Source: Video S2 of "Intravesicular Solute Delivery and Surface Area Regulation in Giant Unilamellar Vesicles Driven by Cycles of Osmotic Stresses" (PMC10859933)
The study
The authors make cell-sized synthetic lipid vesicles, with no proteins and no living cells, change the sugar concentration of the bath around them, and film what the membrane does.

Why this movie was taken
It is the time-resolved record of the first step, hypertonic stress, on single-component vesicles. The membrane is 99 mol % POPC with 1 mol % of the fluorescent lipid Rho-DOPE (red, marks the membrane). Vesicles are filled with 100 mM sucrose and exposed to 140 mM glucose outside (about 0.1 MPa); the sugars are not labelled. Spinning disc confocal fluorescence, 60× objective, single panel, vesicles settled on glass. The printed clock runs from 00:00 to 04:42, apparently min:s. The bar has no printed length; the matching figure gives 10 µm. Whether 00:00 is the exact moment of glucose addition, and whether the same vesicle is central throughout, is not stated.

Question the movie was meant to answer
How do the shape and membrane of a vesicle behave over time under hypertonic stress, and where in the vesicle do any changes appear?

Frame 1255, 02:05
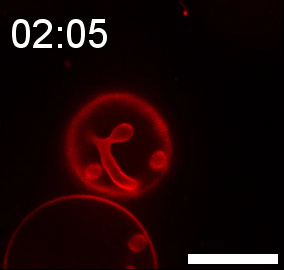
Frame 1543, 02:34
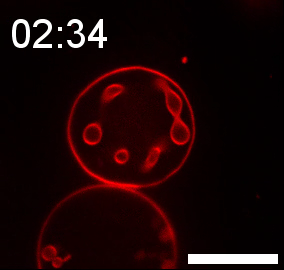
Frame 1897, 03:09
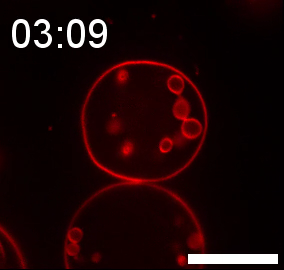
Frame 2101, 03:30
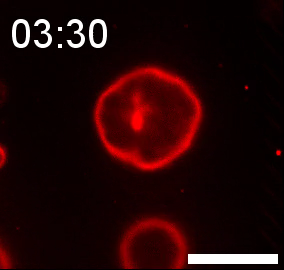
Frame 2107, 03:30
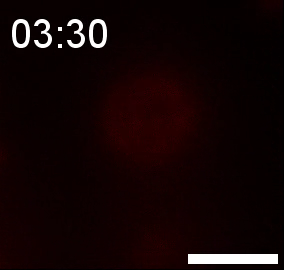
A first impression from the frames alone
Smooth tubes turn into pearl chains minutes after most shrinkage has stopped. Seen: the arm is a smooth tube at 02:05 and 02:09, has a waist at 02:17, is dumbbell-like at 02:49, and belongs to a bead chain with tight necks at 03:21. The arm beneath the rim also goes from tapered lemon shapes (02:25-02:34) to three round beads (03:05-03:13). The outer membrane stays near 14 µm at the equator throughout, so ongoing volume loss is not an obvious driver. Inference: the tubes relax late, perhaps by slow growth of inward-bending preference (sugar exchange, lipid redistribution or light-induced lipid change) or a slight rise in tension. The background describes no delayed second stage.

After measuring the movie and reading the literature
Inward vesicle tubes turn into bead chains late
In one artificial lipid vesicle shrunk by a sugar solution, the folds pushed inward went from small beads to wide, mostly smooth tubes, and then, two to three and a half minutes in, pinched into chains of larger round beads.

The cause of this change cannot be settled here, because the needed tests (timed z-stacks, varied light dose, equal sugars, controlled tension) do not exist in the files. What follows is one vesicle out of one that can be followed.

When the vesicle loses water it has surplus membrane, which folds inward. The folds begin as a cluster of small beads (0:08-0:12) and turn into wide tubes by about 0:20. They stay mainly tubular for about two minutes, then become chains of larger beads.

The late step is real. Focus moves throughout, so three planes were each compared with themselves, and all three agree. Two central arms are rods at 1:55, waisted at 2:47 and beaded at 3:29. The right-hand equatorial arm goes from tapered tube to three beads between 2:03 and 3:05. The cap junction is last. In sharp-rim planes alone, elongated outlines are 67 of 121 at 15-60 s, 20 of 58 at 135-165 s and 0 of 95 at 180-210 s. These are repeated views of a few folds.

Several results count against the finding as worded. Waists were present before 2:05, at 0:58 and 1:45. The 2:17 waist coincides with a change of plane. Radius falls by up to 4% across the window, with no strictly sharp equator frames between 2:00 and 2:45, so residual water loss remains possible. A neighbour was already beaded by 0:56, and a vesicle in another movie keeps a tube, so the delay is not general. Rim brightness also rose and fell before the change, so illumination cannot be excluded.

Beads are about 1.4 times as wide as the tubes, near the 1.5 expected when a cylinder becomes spheres at fixed area and volume. This favours a rearrangement of the folds toward an inward preferred curvature, as an inference. Whether that preference grows slowly is untested.

None of the five other movies opened records this step over time. The paper prints the sequence in Figure 1g but its text has buds fusing into bead networks that do not coarsen into uniform cylinders. Figures S2-S5 show only end states and the control. Nearest known work, PMC6465328, describes coexisting necklace and cylindrical inward tubes, with cylinders favoured at greater length. What is left is a timed example in the opposite direction, in one vesicle.

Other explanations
1. Residual deflation (about 0.3): bin-median fitted radius falls from 63.2 to about 60.5 px across the window. Outline-based radius is noisier, 63.7 px at 115 s, 65.7 at 117.5 s, 63.8 at 193 s, so it neither proves nor removes it.
2. Light-induced lipid change (about 0.1): imaging is repeated throughout, so dose and time are confounded. Rim peak in sharp frames rises 124 to 180 by 60-75 s, then falls to 130-154; display or illumination may have changed shortly before pearling, which I cannot separate. The neighbour's early beads argue against one common dose threshold, but its folds are thinner.
3. Tension rise (about 0.1): outline becomes rounder (fit residual about 2 px at 1:00, about 0.5-0.9 later), but this may be an effect.
4. Focus change: rejected as main cause by 3 of 3 matched planes and by the sharp-rim-only count; it explains the 2:17 waist.
5. The paper's bud-fusion account fits the early beads-to-tubes step, not the later tubes-to-beads step.

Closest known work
PMC6465328 (opened, matching passages), nearest: deflated giant vesicles with inward tubes, necklace-like and cylindrical shapes coexisting; theory gives necklace when short, cylinder above a critical length. Same: both inward shapes, preferred-curvature control. Differs: polymer-filled vesicles, and the reverse direction here. Left as new: a timed cylinder-to-bead change in one single-lipid vesicle in sugar, visible but unnamed in the source figure.
PMC12566062 (opened, matching passages): theory using the Bhatia et al. 2020 sucrose/glucose multispheres; same sugars and end shape; no delayed tube stage in passages read. Bhatia paper not opened.
PMC6081385 (opened, matching passages): inward nanotubes on deflation from lipid asymmetry; no pearling passage found.
PMC6959615 and PMC11481189 (not opened, abstracts only): time-dependent preferred curvature model; light-induced asymmetric oxidation.

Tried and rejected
Two script versions returned no output and were replaced. Focus artefact: tested by matched planes and by counting within rim-width classes; rejected except at 2:17. Constant outer size: rejected in favour of a possible late fall of up to 4%. A delay common to all vesicles: rejected, the neighbour was beaded by 0:56 and S6 keeps a tube. Illumination as driver: not separable from time. Micrometre sizes: not adopted because legends disagree. Eight literature searches found no report of wide inward tubes pearling minutes after a sugar step; they cover titles and abstracts of open papers only.

